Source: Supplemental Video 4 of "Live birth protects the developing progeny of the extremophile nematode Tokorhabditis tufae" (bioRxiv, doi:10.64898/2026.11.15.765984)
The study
T. tufae, from hypersaline, arsenic-rich Mono Lake, carries its young in the uterus and gives birth to larvae instead of laying eggs. The authors study the anatomy, stress tolerance and behaviour of mothers and of larvae before and at birth.

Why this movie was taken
To follow the behaviour of larvae removed from the uterus. Four larvae cut out of one day-2 adult (no mutation or drug is mentioned; presumably wild type) were placed on an NGM agar plate with a small spot of OP50 bacteria. Single panel, transmitted light from an LED back light, no fluorescent marker; larvae appear dark on grey. Recorded at 3 frames per second and shown sped up. The printed clock is hour:min; usable frames run from 00:27 to 06:58. Printed text numbers individual larvae and carries the authors' annotations. Scale bar 0.5 mm.

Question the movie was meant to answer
How do the posture, movement and position of individual larvae behave over several hours outside the mother?

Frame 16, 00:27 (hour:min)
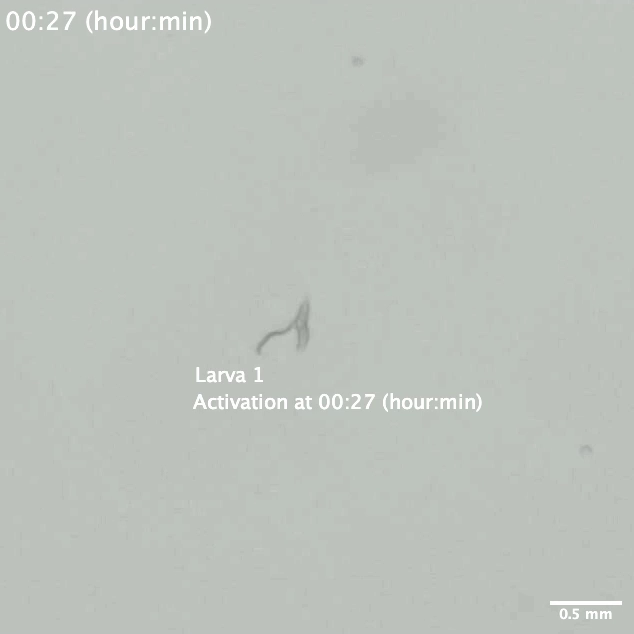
Four larvae of *Tokorhabditis tufae* have been cut from one mother's uterus, where she would normally carry them until birth. Each is a pressurised tube of cuticle lined with dorsal and ventral body-wall muscle. In nematodes such as *C. elegans*, motor neurons contract one side while relaxing the other, and the bends travel along the body to drive crawling. That circuit must be permitted to run: nematodes also have quiescent states in which neuromodulators silence it although the muscles remain able to work. The experiment asks whether larvae deprived of the uterus start moving at once, together, or each on its own schedule, and whether they then disperse or find food.

Removal from the uterus does not start crawling at once: the larvae lie straight, side by side in one compact clump, and hardly change from 00:00 to 00:21. One body then kinks at 00:25 and by 00:27 reaches out of the clump in a shallow S-curve, a posture that needs opposite muscle sides contracting at different points along its length. The authors mark Larva 1 as activating now, and this is probably that animal. Its siblings, roughly 0.4 to 0.5 mm long, stay nearly straight, though the clump turns slightly as Larva 1 pulls on it. The faint patch about 1.5 mm away is probably the OP50 bacteria.

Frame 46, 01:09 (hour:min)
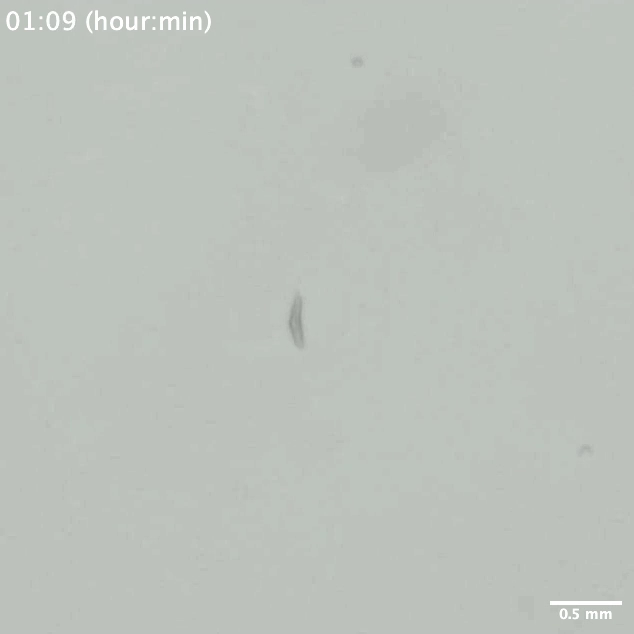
Activation and departure are separate steps: Larva 1 stays in the clump for about half an hour after its first bends before it crawls away. It hooks sharply at 00:29, slides partly back among its siblings by 00:37 and keeps working there, bending the clump at 00:43 and stretching it lengthwise until 01:01. By 01:03 the clump is shorter and slimmer, and one larva in deep bends lies about 1.4 mm away, a net speed near 12 µm/s. This is most likely Larva 1. It passes the probable food patch and is out of view by 01:05. The delay could mean that its wave was still too weak to travel, or that the water film joining the larvae held it.

Once it has gone, the remaining larvae, presumably three, lie almost unchanged from 01:05 to 01:09 in a bundle about 0.4 mm long, bowed slightly in one direction without the alternating bends of crawling. The earlier turning of the bundle was therefore mostly Larva 1's doing. Half an hour of its pushing has not set its siblings crawling, although all met air, agar and the smell of food together. Differences in maturity or arousal threshold may set each larva's delay.

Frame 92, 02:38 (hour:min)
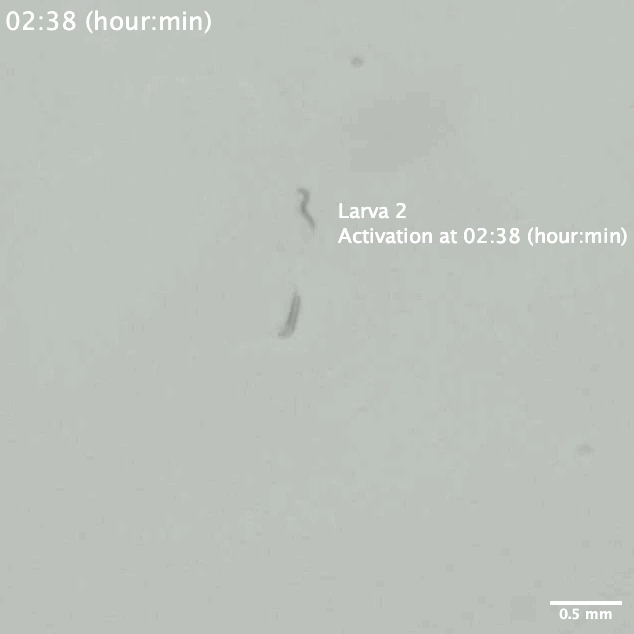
A second larva's crawling circuit has now switched on, 2 h 11 min after the authors' time for Larva 1, so these siblings are waking one by one. The bundle holds nearly still for almost an hour and a half, with only small bends at one end around 01:40 to 01:50. It kinks in the middle at 02:36, and by 02:38 Larva 2 lies clear of it, about 0.75 mm away, with alternating bends along its body. Larva 2 thus goes from stillness to travel in about four minutes, without the half-hour lingering of Larva 1. Its muscles were therefore probably competent earlier and held quiet by the nervous system, although late maturation of the circuit would look the same.

The remaining bundle, probably two larvae, is still nearly straight and pressed lengthwise. It has tilted and shortened slightly, as expected if a departing sibling dragged on the shared water film, so this need not be their own movement. Neither Larva 1's departure nor Larva 2's has visibly roused them. Larva 2 is now closer to the probable food patch, but one position cannot show attraction.

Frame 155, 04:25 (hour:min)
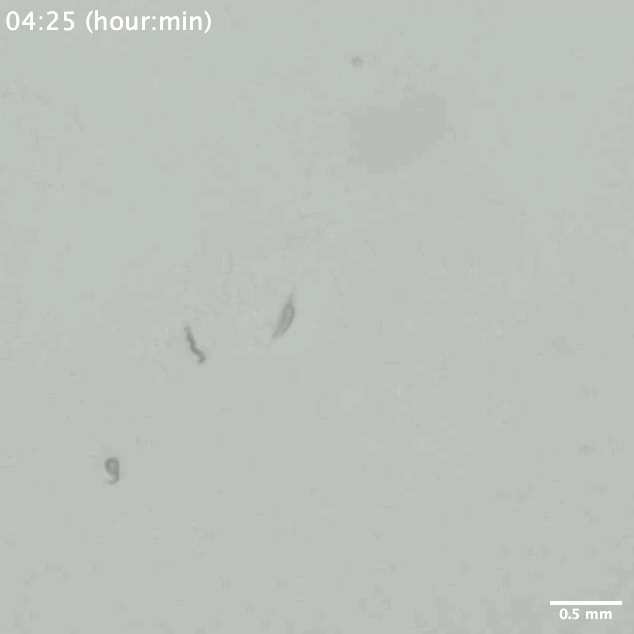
Waking does not mean continuous roaming: Larva 2, if it is one animal throughout, crawls for half an hour and then stops for another. From 02:40 to 03:12 it loops between the bundle and the probable food patch, reaching the patch's edge about 02:56 without entering. By 03:14 a larva, probably Larva 2, lies beside the bundle, and from 03:16 to 03:45 it stays there, mostly folded lengthwise. It bends again from 03:49, presses against the pair until 04:03, pauses folded close by, and crawls again by 04:19. At 04:25 it is about 0.65 mm from the bundle, in shallow alternating bends.

Another free larva appears briefly at the field edge at 03:16, and one is hooked about 1.6 mm from the bundle at 04:25, probably the same animal. With the pair that makes four, so it is probably Larva 1 returning. In *C. elegans* so deep a bend is typical of a reorienting turn.

The bundled pair kinked at 03:02 to 03:04 with no sibling near, and ended the later contact slightly bowed apart, yet neither left. Waiting larvae can therefore bend, and a sibling's touch has not released them.

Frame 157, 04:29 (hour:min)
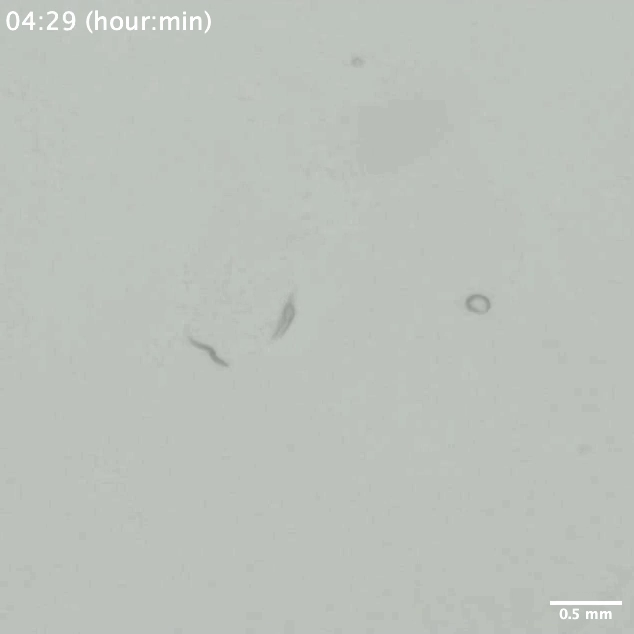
Two siblings now differ in how far they travel as well as in when they woke. The larva that was hooked in a turn is out of view at 04:27, and at 04:29 a larva lies coiled about 2.8 mm from that spot, on the far side of the bundle. If it is the same animal, it left the field and came back within four minutes, a path of at least about 4 mm, or near 18 µm/s, which is fast, sustained crawling. Its body closes into a ring about as long around as the larva itself, so muscles along one side are shortened over its whole length, probably another deep reorienting turn. It is nearer the probable food patch but still about 1 mm from its edge.

The free larva beside the bundle had swivelled by 04:27, moving only about 0.1 mm, and then kept that posture to 04:29. The two could have swapped places before 04:27, but the animal now coiled would still have had to leave and return.

The bundled pair kept both posture and place, which strengthens the case for quiescence.

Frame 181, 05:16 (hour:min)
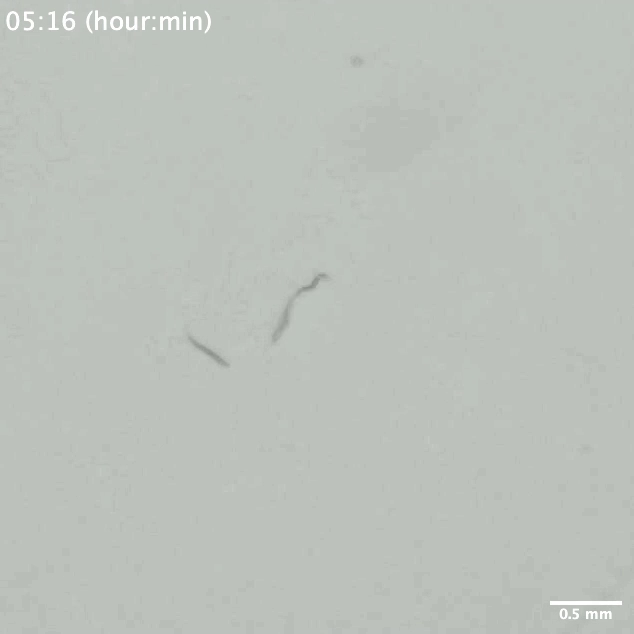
A third larva is probably switching on its crawling circuit, nearly five hours after the authors' mark for Larva 1. The bundled pair keep their place, and nearly their posture, until 05:14; by 05:16 a body with several tight alternating bends reaches from the bundle's end, and the remainder has lost its double outline, as if one sibling is left. Quiescence thus gives way within about two minutes after hours of holding, which suggests a threshold-like release more than slowly strengthening muscle. The wanderer brushing past on its return is the alternative. It crossed about 2.4 mm between 04:29 and 04:31, if it is the coiled animal, at about 20 µm/s, and then appeared repeatedly along one field edge until 05:03, so it is probably just out of view.

The free larva beside the bundle does the opposite and winds down. Until about 04:53 it bends and swings one end without travelling, then it straightens, and from 05:05 it lies still. Bending and sustained travel therefore seem separable, and a larva that has crawled can lapse again into what looks like quiescence.

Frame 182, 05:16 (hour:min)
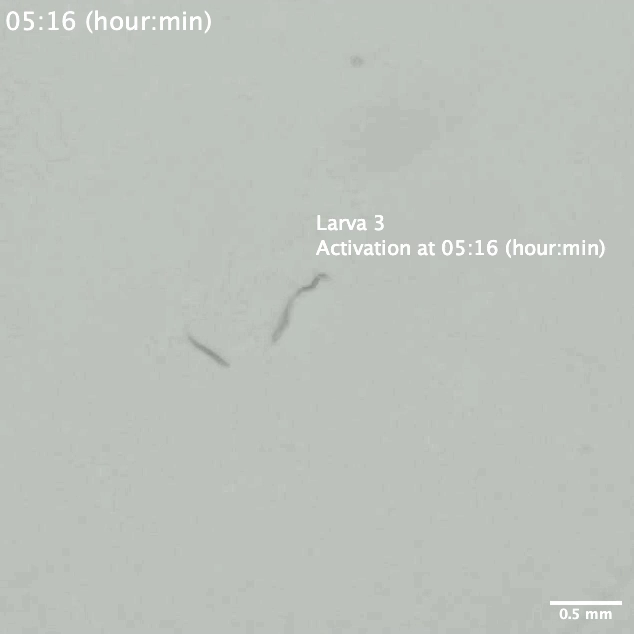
The larvae themselves do not change here. Every posture is identical, probably because the movie is held still for the label, so this says nothing about whether any larva is at rest. What is new is the authors' mark of Larva 3 activating at 05:16, beside the body with tight alternating bends at the bundle's end. That supports the earlier reading that a bundled sibling has switched on its crawling circuit, and makes a passing wanderer less likely.

The three activations now fall at 00:27, about 02:38 and 05:16, gaps of a little over two and then two and a half hours. Siblings in a shared environment thus differ by nearly five hours. One guess is that embryos fertilised in succession reach neural maturity in succession; another is that each leaves quiescence at random. Three events cannot separate these. The fourth larva, probably the straighter body still touching Larva 3, has not been marked as active.

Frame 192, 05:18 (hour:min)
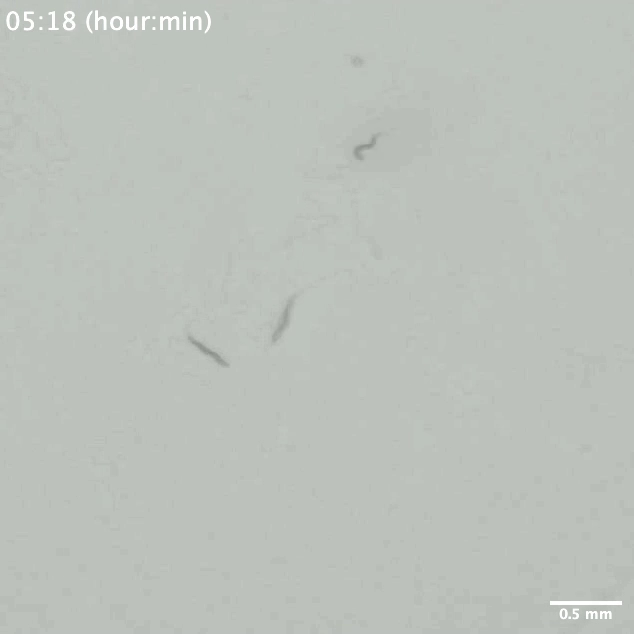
Larva 3 goes from its first marked activity to crawling a body length or more within about two minutes, so its motor circuit and muscles were probably already competent before release. The tightly bent body has left the bundle's end, and a larva with deep alternating bends now lies about 1 mm away, on the near edge of the probable OP50 patch. It is most likely Larva 3, since a faint, broken trace leads from the bundle toward the patch, though the unseen wanderer could have arrived instead. If it is Larva 3, it averaged roughly 8 µm/s or more.

This is the first larva seen clearly on the patch; Larva 2 reached only its edge, about 02:56. Odour attraction could have guided Larva 3, but one arrival so close by could also be chance.

The sibling left behind is now clearly a single, nearly straight body that kept its place as Larva 3 pulled away, so contact with an active neighbour has not visibly roused it. The free larva nearby has also held its posture, supporting a lapse into quiescence.

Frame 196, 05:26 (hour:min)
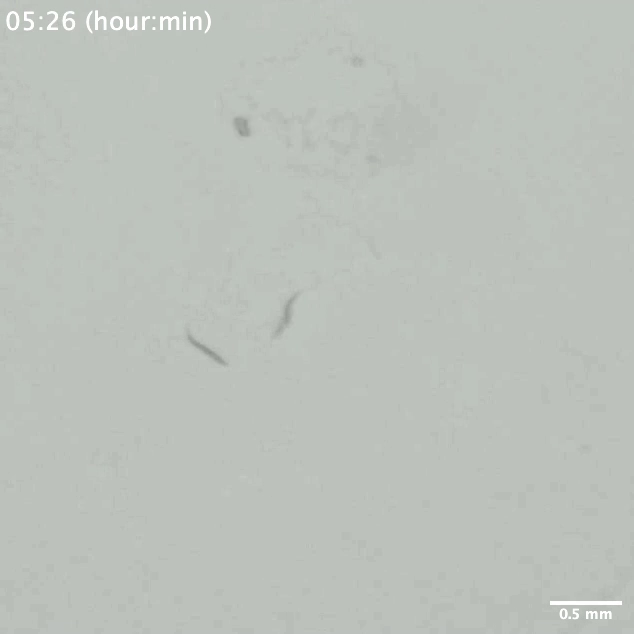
Larva 3, if it is the animal seen on the patch, shuttles back and forth across the near edge of the food without stopping on it. By 05:20 it has moved about 0.7 mm off the probable OP50 and bent into a hairpin, by 05:22 it is back at the patch edge, at 05:24 it is crawling on the patch itself, and by 05:26 it is about 0.9 mm away and folded into a compact knot. Each two-minute step is 0.3 to 0.9 mm, and fresh looping marks between its stops show that the true path is longer. Repeated returns could mean that bacterial cues turn it back each time it leaves; undirected looping close by would look similar. *C. elegans* typically slows on bacteria, and this larva shows no such stop.

The last bundled sibling has stayed in place but now carries a gentle S-bend where it was nearly straight, and the other stationary larva has flexed one end slightly. Neither has travelled, so quiescence probably permits weak local contractions without a propulsive wave; the bends could also precede release.

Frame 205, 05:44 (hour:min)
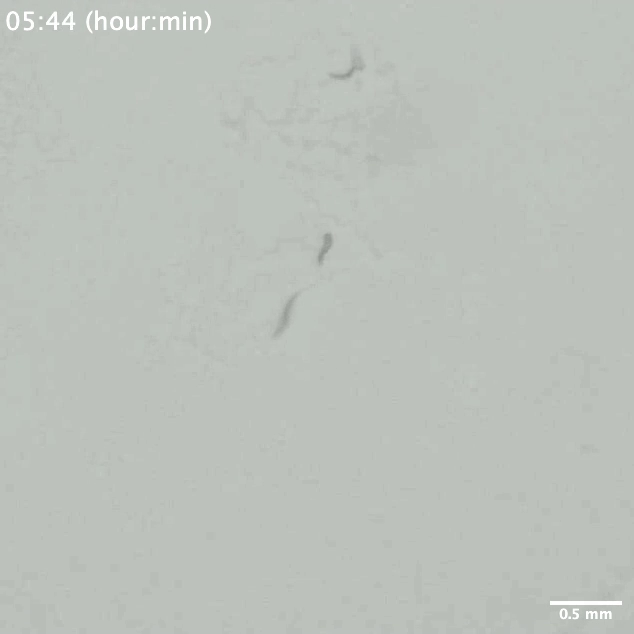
The larva that had stayed beside the last sibling for about an hour resumes crawling, so its immobility was a reversible pause rather than loss of motor ability. It lies nearly straight until 05:34. By 05:36 its place is empty and a larva in deep bends lies about 0.7 mm away; by 05:38 a larva, most likely the same one, lies about 0.55 mm to the food side of the last sibling. There it stops again and folds up by 05:44. Its waking took under two minutes and the run only a few minutes more. The wanderer, glimpsed at the far edge at 05:28, brings the count to four but could also have come in.

The knotted larva, probably Larva 3, unfolds from 05:28, crawls about 0.5 mm by 05:32 and reaches a small speck on the agar by 05:34, about 0.3 mm beyond the edge of the probable OP50. It coils on the speck at 05:36 and by 05:40 has stopped in a hook with one end on it. The speck was there from the start and its nature is unknown; the larva may be held by liquid around it or simply pausing.

The last sibling has kept its place, and its S-bend has partly relaxed, so that bending did not lead straight to release.

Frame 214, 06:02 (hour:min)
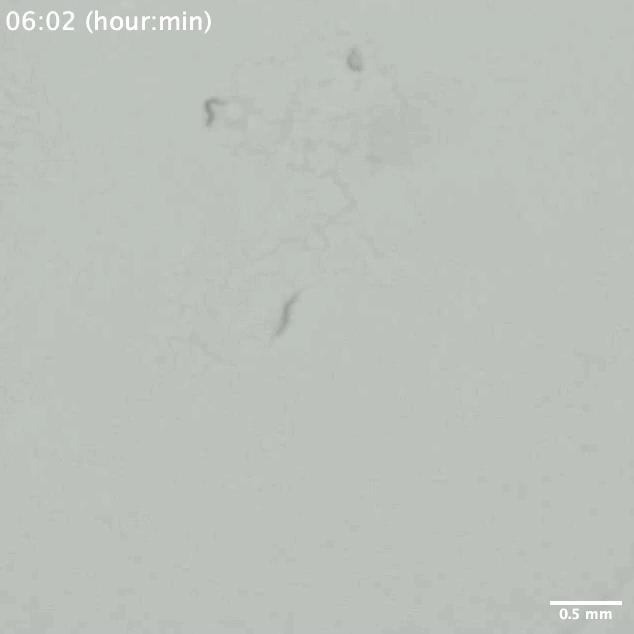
A free larva has switched from rest to fast crawling, showing that even an activated larva alternates between the two. The animal near the last sibling stayed in one place from 05:38 to at least 05:56, folded for most of that time and changing shape only slightly. By 06:00 it was bent in a crawling wave about 0.4 mm away, and by 06:02 it was over 1 mm further on, a net speed near 9 µm/s. A fresh winding track links the positions, so this is almost certainly one animal. It skirted the probable OP50 without stopping, which argues against strong food retention.

The hooked larva, probably Larva 3, stayed at the speck throughout. It swung its free end and drew it in by 05:54, though its outline there merges with the speck. Brief knots can be reorienting turns, but in *C. elegans* those last seconds, so folds held for minutes are more likely pauses. Neuromodulators may switch crawling on and off, though frames this sparse could miss small movements.

The last sibling's S-bend has sharpened slightly again, but it has not travelled.

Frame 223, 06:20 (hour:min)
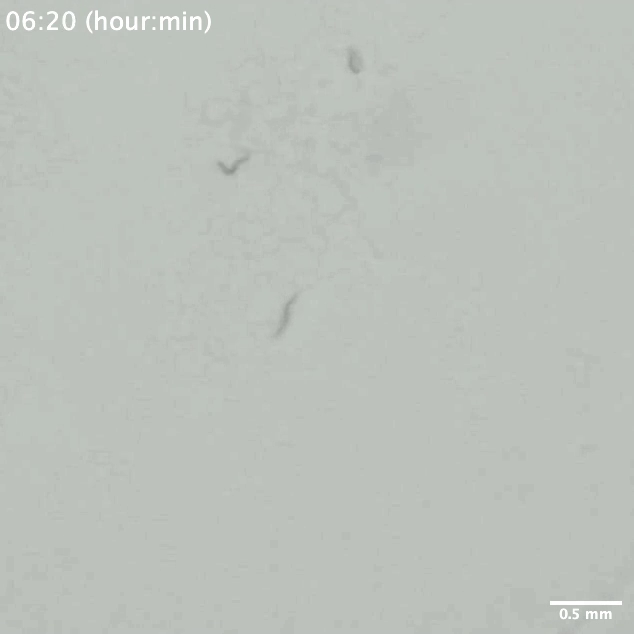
An active larva has moved from a long run to local searching: it keeps crawling but covers the same small area. From 06:02 to 06:08 it travels at least 1.8 mm yet ends only about 0.6 mm from where it began, sweeping away from the food at 06:06 and back at 06:08 in a tight loop. By 06:10 a curled larva, probably the same one, is back at the start. Frequent reversals and turns would produce this, and the accumulating tracks fit. The looping stays roughly 0.4 to 1 mm from the near edge of the probable OP50, so my view that food has little hold needs softening: in *C. elegans*, local search often follows loss of food. Chance turning would look similar.

The curl is unchanged to 06:14, when four bodies are visible, so the wanderer probably returned briefly, unless the curl is a compression remnant by then. Only one remains there at 06:16, so the larva crawling at 06:20 cannot be named confidently.

The larva at the speck, probably Larva 3, opens into a hook around 06:06 to 06:12 and tightens again without travelling, so its long pause permits local bending. The last sibling holds its shallow S-bend, still unreleased.

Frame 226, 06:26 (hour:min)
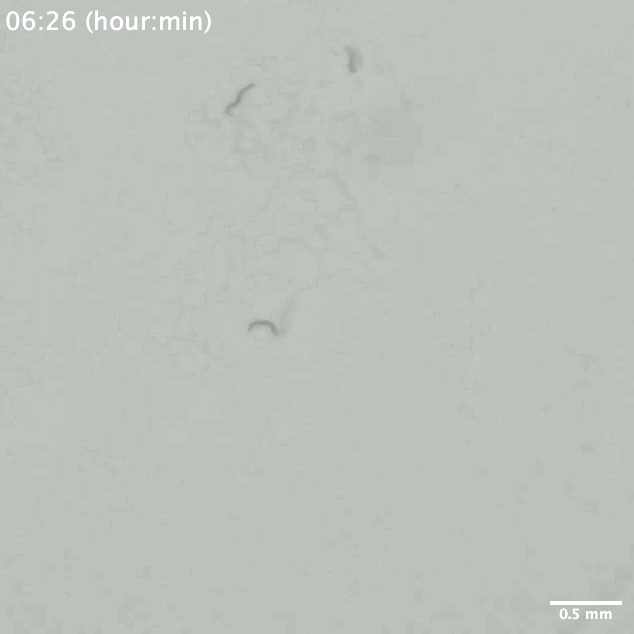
The last sibling is now probably leaving quiescence, almost six hours after the authors' mark for Larva 1. The first sign comes at 06:22, when one end hooks to the side while the rest of its body keeps the shallow S-bend; at 06:24 it still has its place. By 06:26 that place holds only a faint imprint, probably left in the agar or water film, and a strongly arched larva lies just beside it with one end still at the imprint's edge. Its centre has moved only about 0.15 mm, so it has broken free but not yet shown sustained crawling. No sibling was visible within about 1.1 mm beforehand, which favours an internal trigger over touch. In *C. elegans*, larvae are also quiescent during moults (PMC4495980), so the end of a moult is one possible trigger. The release within about four minutes resembles Larva 3's. The latest gap is roughly 70 minutes, against more than two hours for the earlier ones, so waking is not evenly spaced.

The roaming larva crawls about 0.4 mm by 06:22, then stops, probably pausing again. The larva at the speck briefly opens into a hook and refolds without travelling.

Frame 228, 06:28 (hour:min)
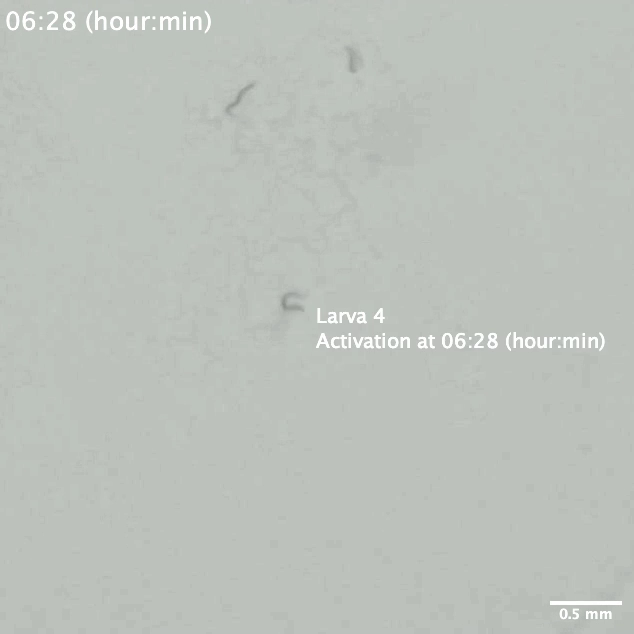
The last sibling is now clearly out of quiescence: the authors mark Larva 4 as activating at 06:28, and within two minutes its broad arch has become a tight U, turned by roughly a quarter circle. Its centre has moved about 0.25 mm, back across its resting place, so it is bending strongly and reorienting without dispersing yet. Muscles along one side are shortened through the middle of the body, probably in a turn or after a reversal. Larva 3 covered more ground in its first two minutes, so early travel varies between siblings.

All four larvae have now activated over six hours, at gaps of about 2 h 11, 2 h 38 and 1 h 12. The long immobility was therefore reversible, not fatal dissection damage, though staggered maturation still competes with individual release from quiescence.

The other two visible larvae barely change: one stays folded, the other pauses in a shallow S-bend. Larva 4's waking has not visibly roused them.

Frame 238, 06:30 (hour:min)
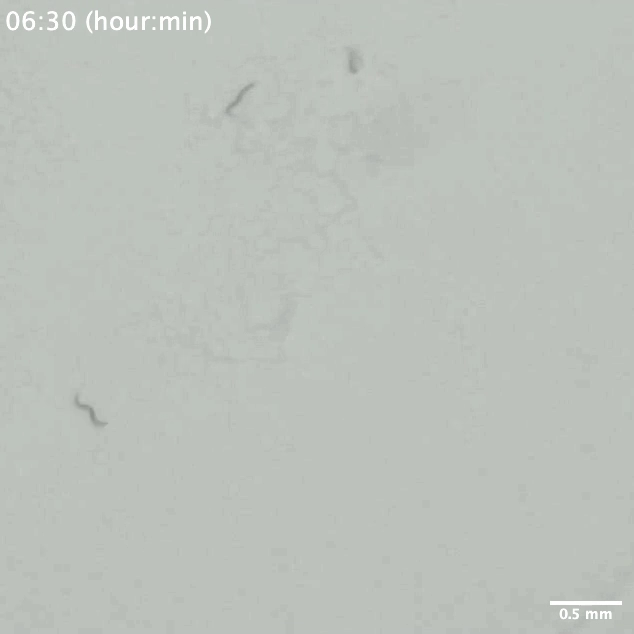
Larva 4 has now gone from bending in place to full crawling, so its motor circuit is producing propulsive waves within about four minutes of breaking free. The tight U beside its resting place is gone, and a larva with several alternating bends lies about 1.6 mm away, a net speed of at least 13 µm/s. A fresh faint track leads from the resting place partway toward it, so this is most likely Larva 4, though the wanderer could have entered as Larva 4 left view. Such speed after six hours of immobility fits a competent neuromuscular system held quiet better than one still maturing.

My earlier contrast with Larva 3 now looks like a short delay rather than weaker travel. Larva 4 has headed away from the probable OP50, roughly doubling its distance to nearly 3 mm, so food odour did not set its first run.

The folded larva and the S-bent larva hold their places, still apparently paused.

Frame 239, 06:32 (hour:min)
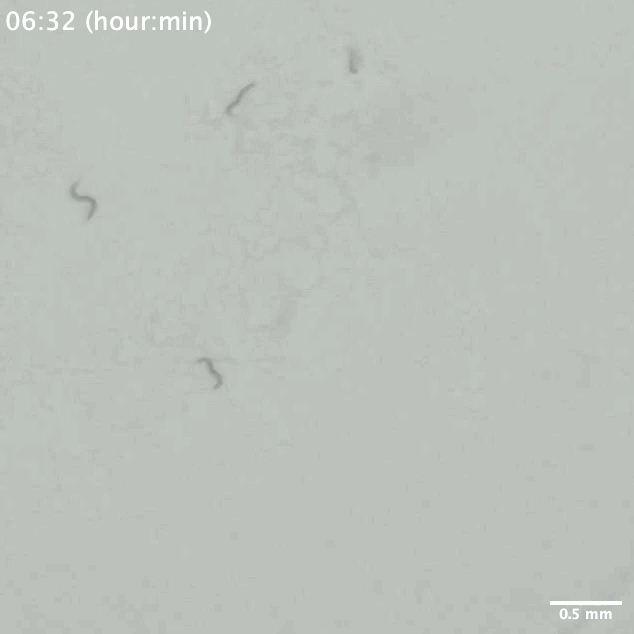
All four larvae survive the six-hour experiment, and they now split evenly between two states: two crawl while two stay paused. The absent wanderer has apparently re-entered, since two larvae with deep alternating bends now occupy the area where only one was visible two minutes ago. One lies about 0.6 mm from the old resting place, the other about 1.5 mm further out, nearer the field edge.

The simplest pairing is that Larva 4 doubled back about 0.9 mm (at least 7 µm/s) while the wanderer came in over the nearby edge. Swapped identities would need only about 12 µm/s, so they stay uncertain. Either way, Larva 4, if it was the animal seen at 06:30, is now nearer the probable OP50, about 2.2 mm against nearly 3 mm. Its outward run was therefore not lasting avoidance, and undirected roaming is the likelier explanation.

The folded and S-bent larvae have not travelled, so their pauses continue.

